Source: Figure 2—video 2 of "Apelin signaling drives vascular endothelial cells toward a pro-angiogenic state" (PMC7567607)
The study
The authors use zebrafish mutants for the Apelin ligands and receptors, with live imaging, cell transplantation and cultured human endothelial cells, to test what Apelin signaling does in endothelial cells while new vessels sprout.

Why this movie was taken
It follows the trunk vessels of a living receptor-mutant embryo, heterozygous for aplnra and homozygous mutant for aplnrb (aplnra+/-; aplnrb-/-). A separate movie shows a wild-type embryo. The transgene Tg(fli1a:EGFP) labels the blood vasculature (green). Intersegmental vessels sprout from the dorsal aorta and grow toward the dorsal side, each led by a tip cell. Single panel, confocal time-lapse, from 23 to 35 hours post fertilization; the printed clock runs from 0 to about 12 h 15 min. The frame interval is not stated. Scale bar 20 µm.

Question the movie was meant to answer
How do the vessel sprouts and their tip cells look and behave over time in an embryo with these receptor mutations?

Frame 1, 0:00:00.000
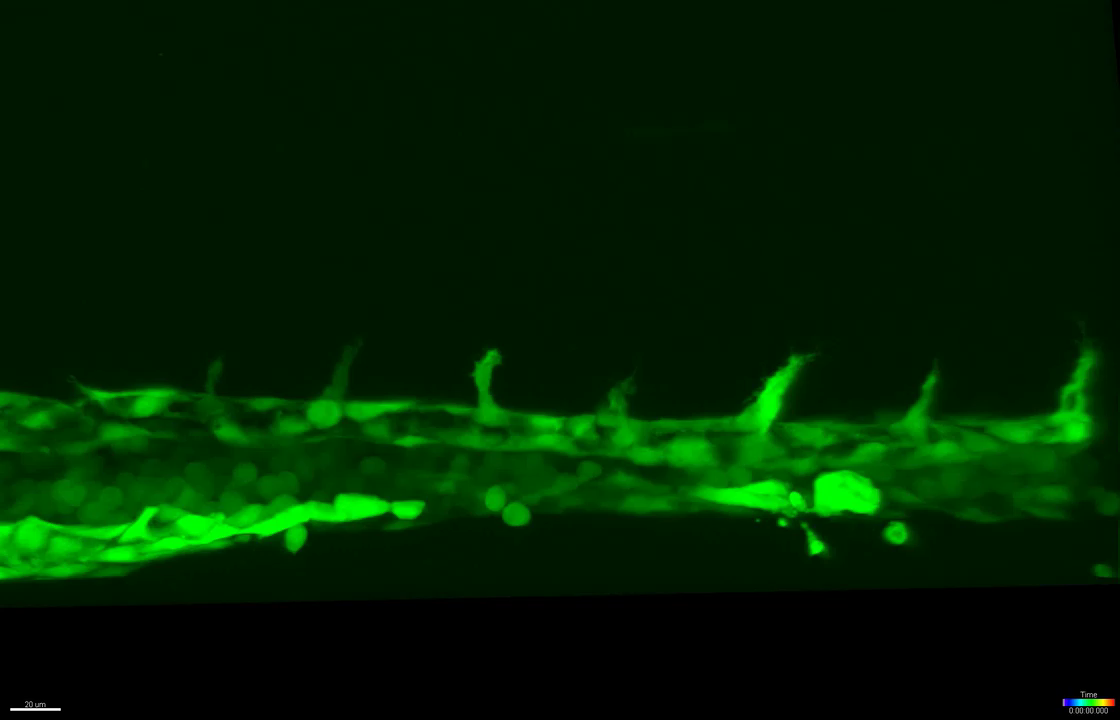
Endothelial cells, marked by fli1a:EGFP, are beginning angiogenesis in the trunk: they leave the wall of the dorsal aorta to build intersegmental vessels. In zebrafish generally, Vegf from surrounding tissue selects tip cells, which extend filopodia and migrate dorsally along somite boundaries. Stalk cells follow and divide, and Notch signaling restrains excess tip behavior. Near the dorsal neural tube, sprouts branch and join neighbors into the dorsal longitudinal anastomotic vessel. Apelin made by dorsal neural progenitors helps draw tip cells there [PMC11225789], acting through the G-protein-coupled receptors Aplnra and Aplnrb. This embryo lacks functional Aplnrb and keeps one normal aplnra allele, so the movie tests how sprouts fare with reduced receptor dosage.

At about 23 hpf, the aorta is a continuous strip, with the developing cardinal vein region below it. Sprouts have emerged at fairly regular intervals, so sprout initiation is possible in this genotype. They are still short, from small buds to roughly 25–30 µm, and unequal in length. Several tips carry fine filopodia, so these cells can probe their surroundings. Rounded labelled cells around the vein are probably blood or hematopoietic cells. In the wild-type embryo filmed from the same nominal stage, sprouts already span about 30–85 µm, so this embryo starts behind, unless the two differ in exact stage or trunk level.

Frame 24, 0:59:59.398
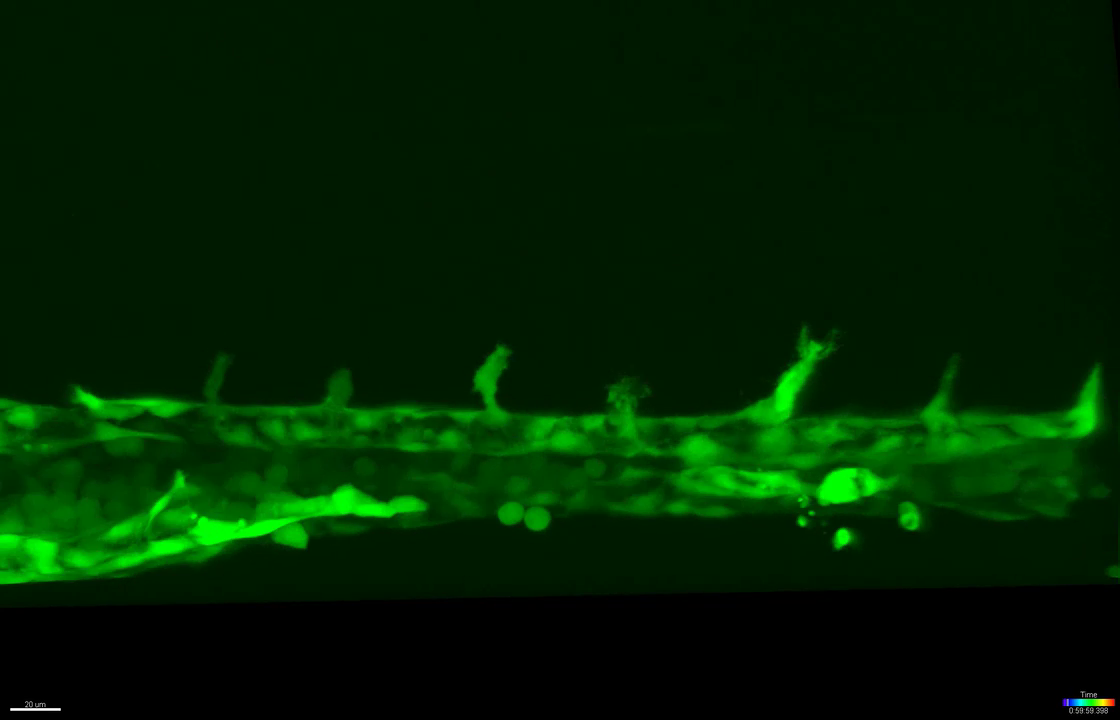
The tip cells keep probing their surroundings, but this turns into clear net dorsal advance in only two cases. The longest sprout gains roughly 10 µm over the hour, and its tip splits into diverging protrusions, probably actin-driven extensions sampling guidance cues before the cell body follows. The faint second sprout near the opposite end of the trunk lengthens by about 6 µm, from roughly 14 to 20 µm. Most other neighbours hardly lengthen: one small bud spreads into a ruffled, filopodia-rich top without getting taller, so protrusive activity and forward migration are separable here. The sprout next to the faint one abruptly looks about 6 µm shorter late in the interval, consistent with tip retraction, though a move out of focus is possible. The sprout at the field edge is being cut off by drift, so its apparent shortening is not evidence of regression.

Reduced Apelin receptor dosage could limit migration, but uneven early growth also fits normal asynchrony. Below the vein, a thin strand joining a labelled cell to small fragments breaks and the cell rounds up, possibly cell death or a detaching blood-lineage cell.

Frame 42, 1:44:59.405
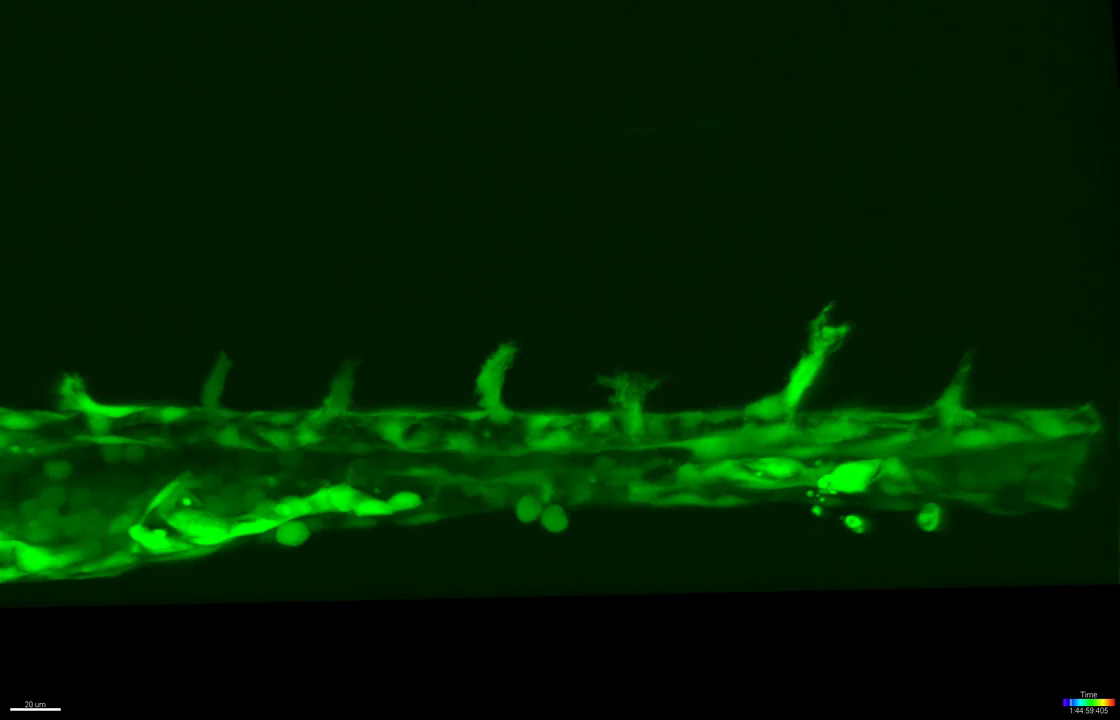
The tip cells are still exploring more than they advance. The leading sprout remains the main exception: its tip gains about 8–10 µm in 45 minutes, largely by extending one branch of its fork dorsally while the cell body lengthens behind and stays joined to the aorta. That fits a leading protrusion gaining hold before the body follows.

The ruffled bud instead spreads along the body axis into a T shape, roughly half again as wide but scarcely taller. Its cell is plainly able to make filopodia, so its delay probably lies in polarizing them dorsally or turning them into traction. Reduced Apelin signaling could weaken that step, but a local barrier or normal pausing could too.

Toward the opposite end, two short sprouts raise new filopodial tips by a few micrometres, making lasting regression there unlikely. The other sprouts in view barely lengthen. Near the vein, the small labelled fragments persist beside the bright cell, which keeps changing shape; whether it is dying remains uncertain.

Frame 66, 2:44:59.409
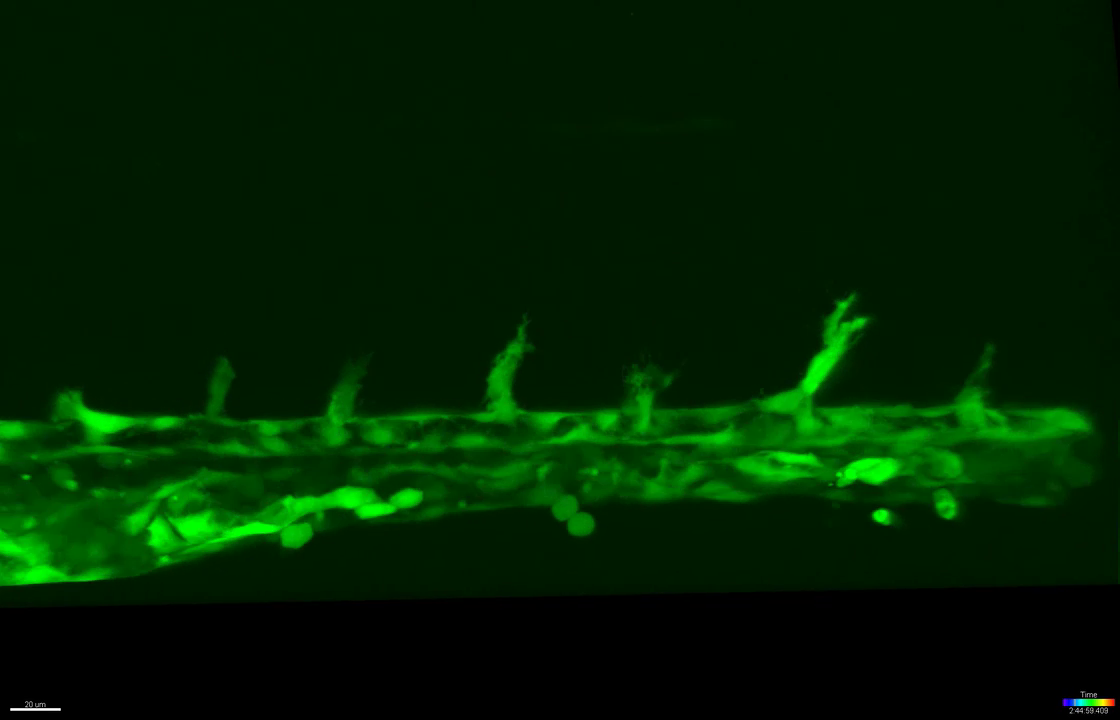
Dorsal advance has passed from the leading sprout to its neighbour beyond the T-shaped bud. That tip cell gains about 9–10 µm in the hour, narrowing into a thin, ragged leading process, with its clearest extension near the end. The longest sprout adds only 2–3 µm: its fork persists while the two branches draw closer together. It is probably pausing while it resolves competing protrusions, so advance here is intermittent, at least in these two cells.

The T-shaped bud loses some lateral spread and raises filopodia roughly 5 µm higher, perhaps beginning to polarize dorsally. This argues against a fixed block, though its cell body has barely followed. At the opposite end, the shortest sprout draws in its filopodia late; this could be temporary. The remaining sprouts change little. Reduced Apelin signaling could slow such progress, but this movie alone cannot separate that from normal pausing.

Beside the vein, the bright cell stays intact and elongates as nearby fragments dwindle, making its own death less likely; the fragments may be being cleared.

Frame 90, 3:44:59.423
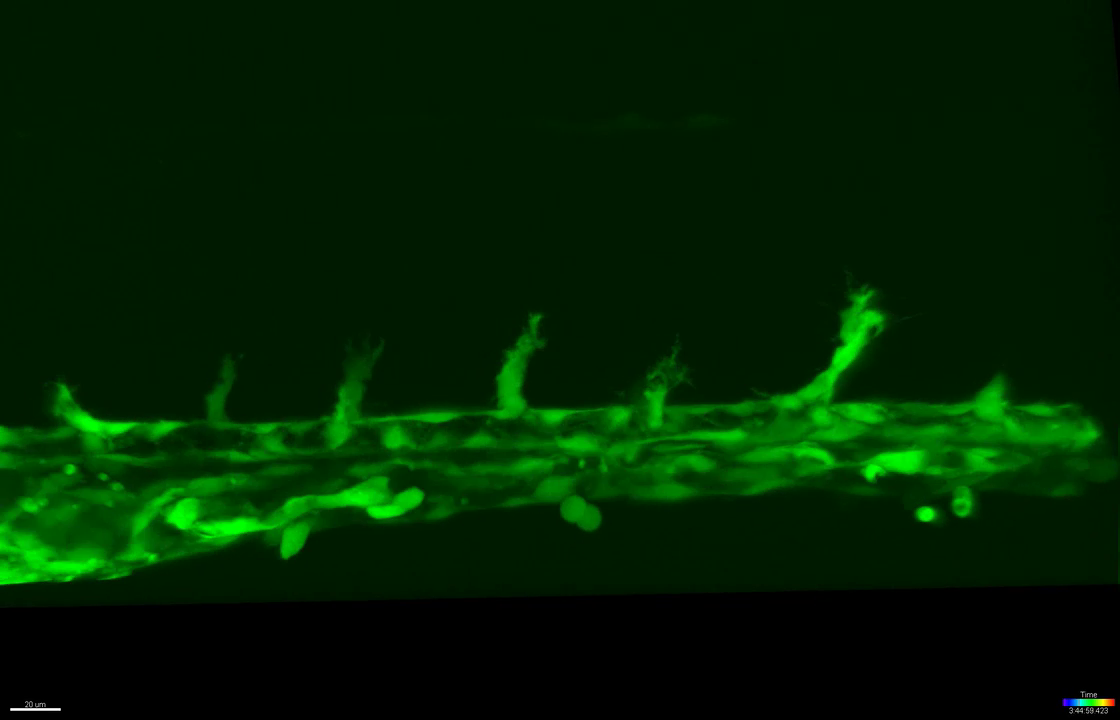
The tip cells are still reshaping more than they climb, and one loses ground. Beyond the longest sprout, the small sprout's thin process persists for most of the hour, then disappears in the last 15 minutes, leaving a compact bud about 10 µm shorter. This is probably a rapid collapse of a poorly anchored protrusion, though the faint process could have left focus.

The longest sprout barely advances. Its fork closes into a broader tip carrying fine new filopodia while its base thins, so cell material is probably moving distally before another step. The neighbour that surged earlier also pauses, but the next sprout along raises a three-pronged tip by about 7 µm while its thicker base moves less, so its protrusions lead the body.

The former T-shaped bud narrows and sends filopodia about 7 µm higher, mostly late, which strengthens the case for gradual dorsal polarization; its body still lags. At the opposite end, the shortest sprout re-extends a pointed, filopodia-bearing tip, so its earlier withdrawal was temporary. Weak stabilization of protrusions could reflect reduced Apelin signaling, but normal cycling remains possible.

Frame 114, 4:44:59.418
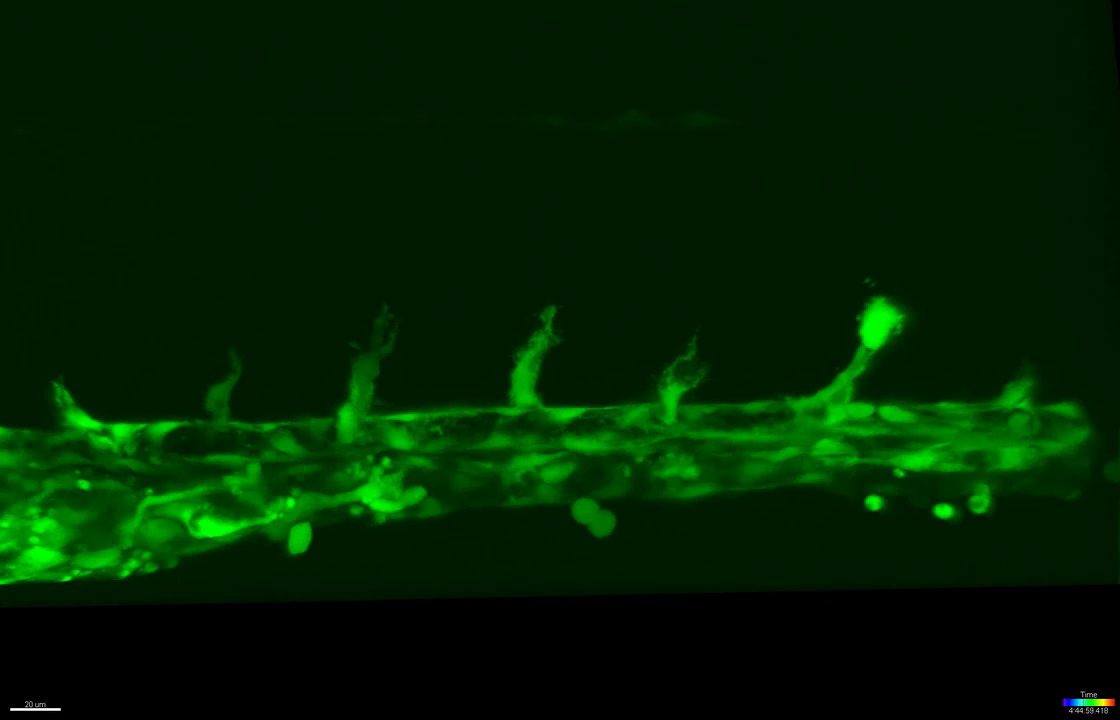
The leading tip cell stops exploring and rounds up, probably to enter mitosis. Over about 45 minutes its filopodia-rich front breaks into beads, then the cell contracts into a compact, bright body on a thin stalk still joined to the aorta. In zebrafish generally, tip cells can divide while sprouting. Because no daughters are visible and fragments remain beyond the tip, damage or early death is possible. The distal gathering I read as preparation for another step now looks more like the start of rounding.

Beside the sprout's base, one oval body in the aortic wall is replaced by two in the last 15 minutes, probably an endothelial division.

The sprout beyond last hour's paused neighbour now leads the advance, extending a thin, ragged process about 15 µm dorsally. Most others gain only a few micrometres, and the collapsed bud partly re-extends, so its retraction was not final.

Below the vein, a round labelled cell appears and moves ventrally, probably a blood-lineage cell leaving. In the vein region near the youngest sprouts, small bright round bodies begin to multiply; they could be cell fragments, vesicles or blood-lineage cells.

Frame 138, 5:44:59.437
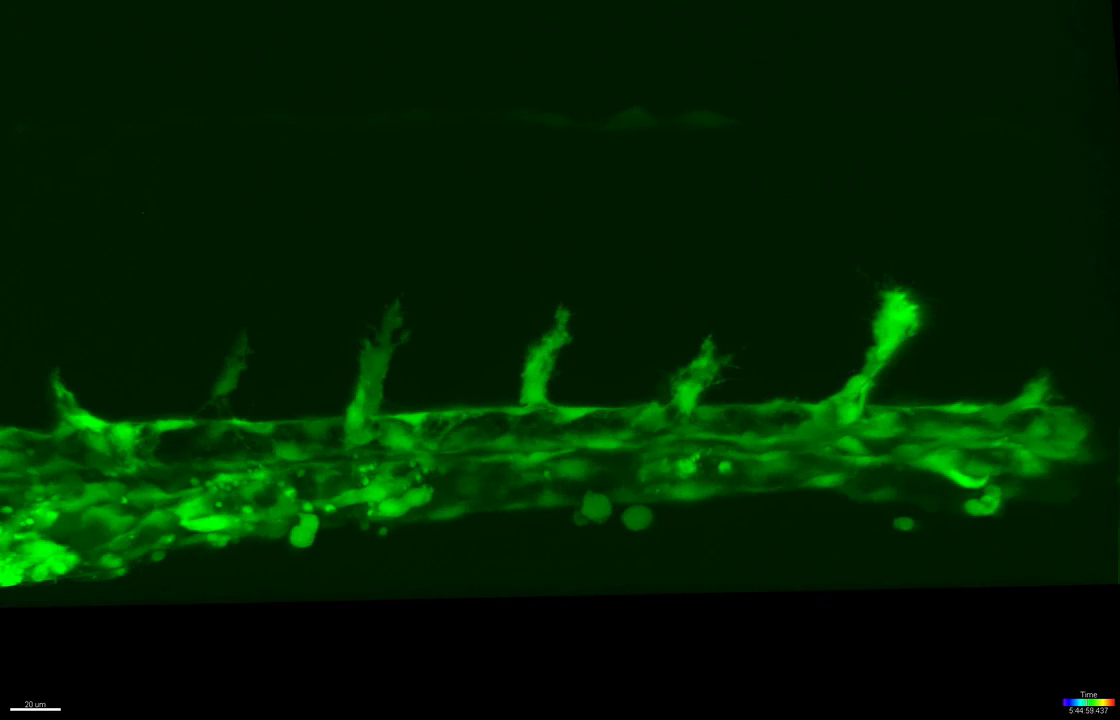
The leading tip cell completes mitosis, so the rounding seen last hour was division rather than death. Within 15 minutes the compact cell becomes two bodies of nearly equal size stacked along the sprout axis. By 30 minutes both have spread into one elongated mass, and fine filopodia return distally. This orientation places one daughter ahead of the other, probably supplying a new tip and a follower. In wild type, tip-cell division usually leaves a larger leading daughter, whereas aplnrb mutants give even-sized daughters [PMC11225789]; the even pair here fits that, though projected area only approximates volume. The front regains about 8 µm, only restoring the height lost on rounding, while cell material refills the thin stalk. Division thus adds cells and explains part of this sprout's pause.

Near the opposite end, the small second sprout moves about 6 µm dorsally, but its base thins to faint threads, so its cell is climbing with a weak link to the aorta, possibly because few stalk cells follow. The former T-shaped bud fills out and probes sideways without rising, and most others barely advance, without visible division to explain it.

Ventrally, two touching round cells separate, consistent with mobile blood-lineage cells.

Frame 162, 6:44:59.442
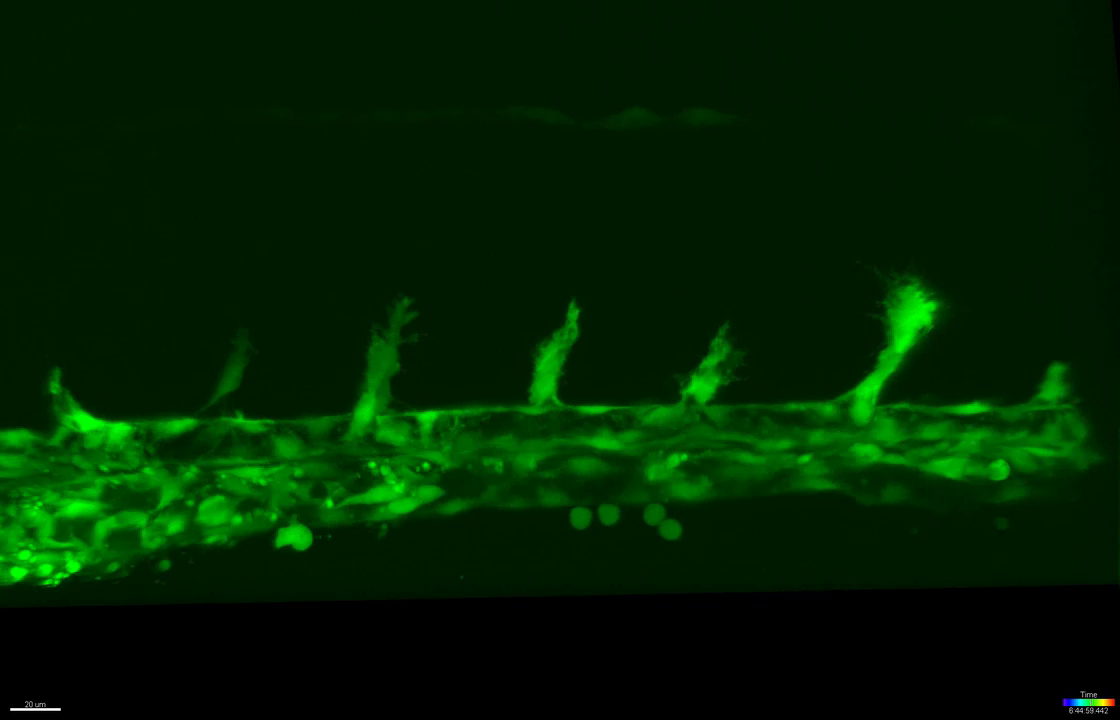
The daughters of the divided tip cell are migrating again, but slowly. The lead cell rebuilds a dense crown of filopodia, and its front climbs only about 3 µm while the stalk evens out and stays joined to the aorta. This favours the idea that division supplied a tip and a follower. The modest gain despite vigorous protrusion suggests that exploration still isn't converting efficiently into traction.

The former T-shaped bud narrows and rises about 5 µm, extending its gradual polarization. The collapsed bud gains a similar height and becomes a sturdier block. The small sprout near the opposite end hardly advances, and its basal threads merge into one tapering tail, so its link to the aorta remains weak. Reduced Apelin signaling could underlie this slow pace.

Ventrally, a large round cell gives way within 15 minutes to two smaller ones, probably a dividing blood-lineage cell; its neighbour may also divide. Near the longest sprout, a lobed cell lying below the vein rounds up and moves into the vein region. A separate bright cell, beneath the vein below the small second sprout, changes from bent to rounded to two-lobed while staying in place.

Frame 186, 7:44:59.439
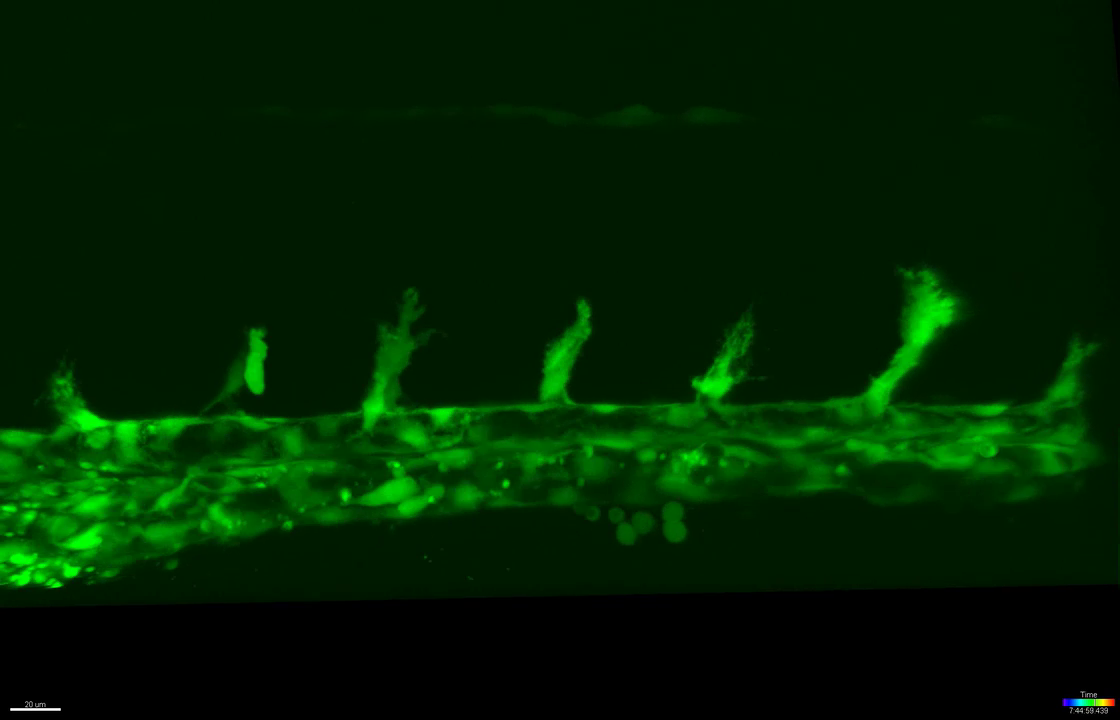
The fastest migration this hour belongs to a cell that is probably not endothelial. The bright cell that had sat beneath the vein, below the small second sprout, polarizes, with pointed protrusions leading and a rounded rear. It travels about 70 µm dorsally in 45 minutes, passing across the vein and aorta to reach that sprout. Such amoeboid speed fits an early macrophage or other myeloid cell still carrying fli1a:EGFP. Its contact with the sprout is seen only in projection, and any function there is unproven.

The endothelial sprouts move far less. The once-collapsed bud now gains roughly 11 µm, spreading branched filopodia, and the former T-shaped bud rises about 6 µm while its body thins. Both can therefore recover and polarize dorsally. The longest sprout climbs only about 3 µm despite its recent division, so added cells have not yet restored its advance. The remaining sprouts gain little, and progress stays patchy.

Below the vein, the round blood-lineage cells increase from four to about six, by division or arrival.

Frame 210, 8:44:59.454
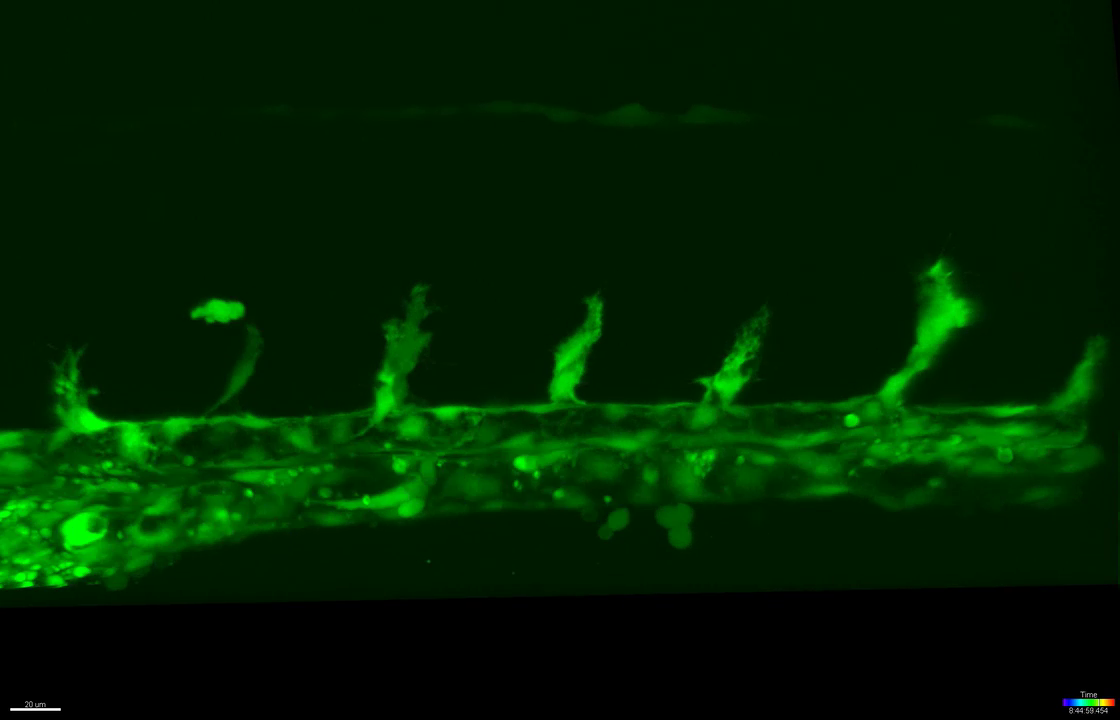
The amoeboid cell stops racing and lingers at the tip of the small second sprout for roughly half an hour, shortening into a two-lobed shape. In the last 15 minutes it turns along the body axis and crawls off toward the end sprout. This visit-and-leave behaviour strengthens the case for a patrolling macrophage or other myeloid cell, since an endothelial cell would be expected to stay joined to the vessel. The sprout is left intact but smooth and dim, its tail still tapering to the aorta. Its tip had been hidden behind the visitor, so any gain is uncertain.

Endothelial advance remains slow. The end sprout grows best, by about 6 µm, with branching filopodia. The longest sprout's broad crown narrows into a pointed tip, perhaps repolarizing dorsally, but climbs only about 3 µm; the others gain 1–3 µm. Weak traction remains plausible.

Near the end sprout, below the aorta, a bright cell now surrounds a dark cavity, possibly a phagocyte with a large vacuole.

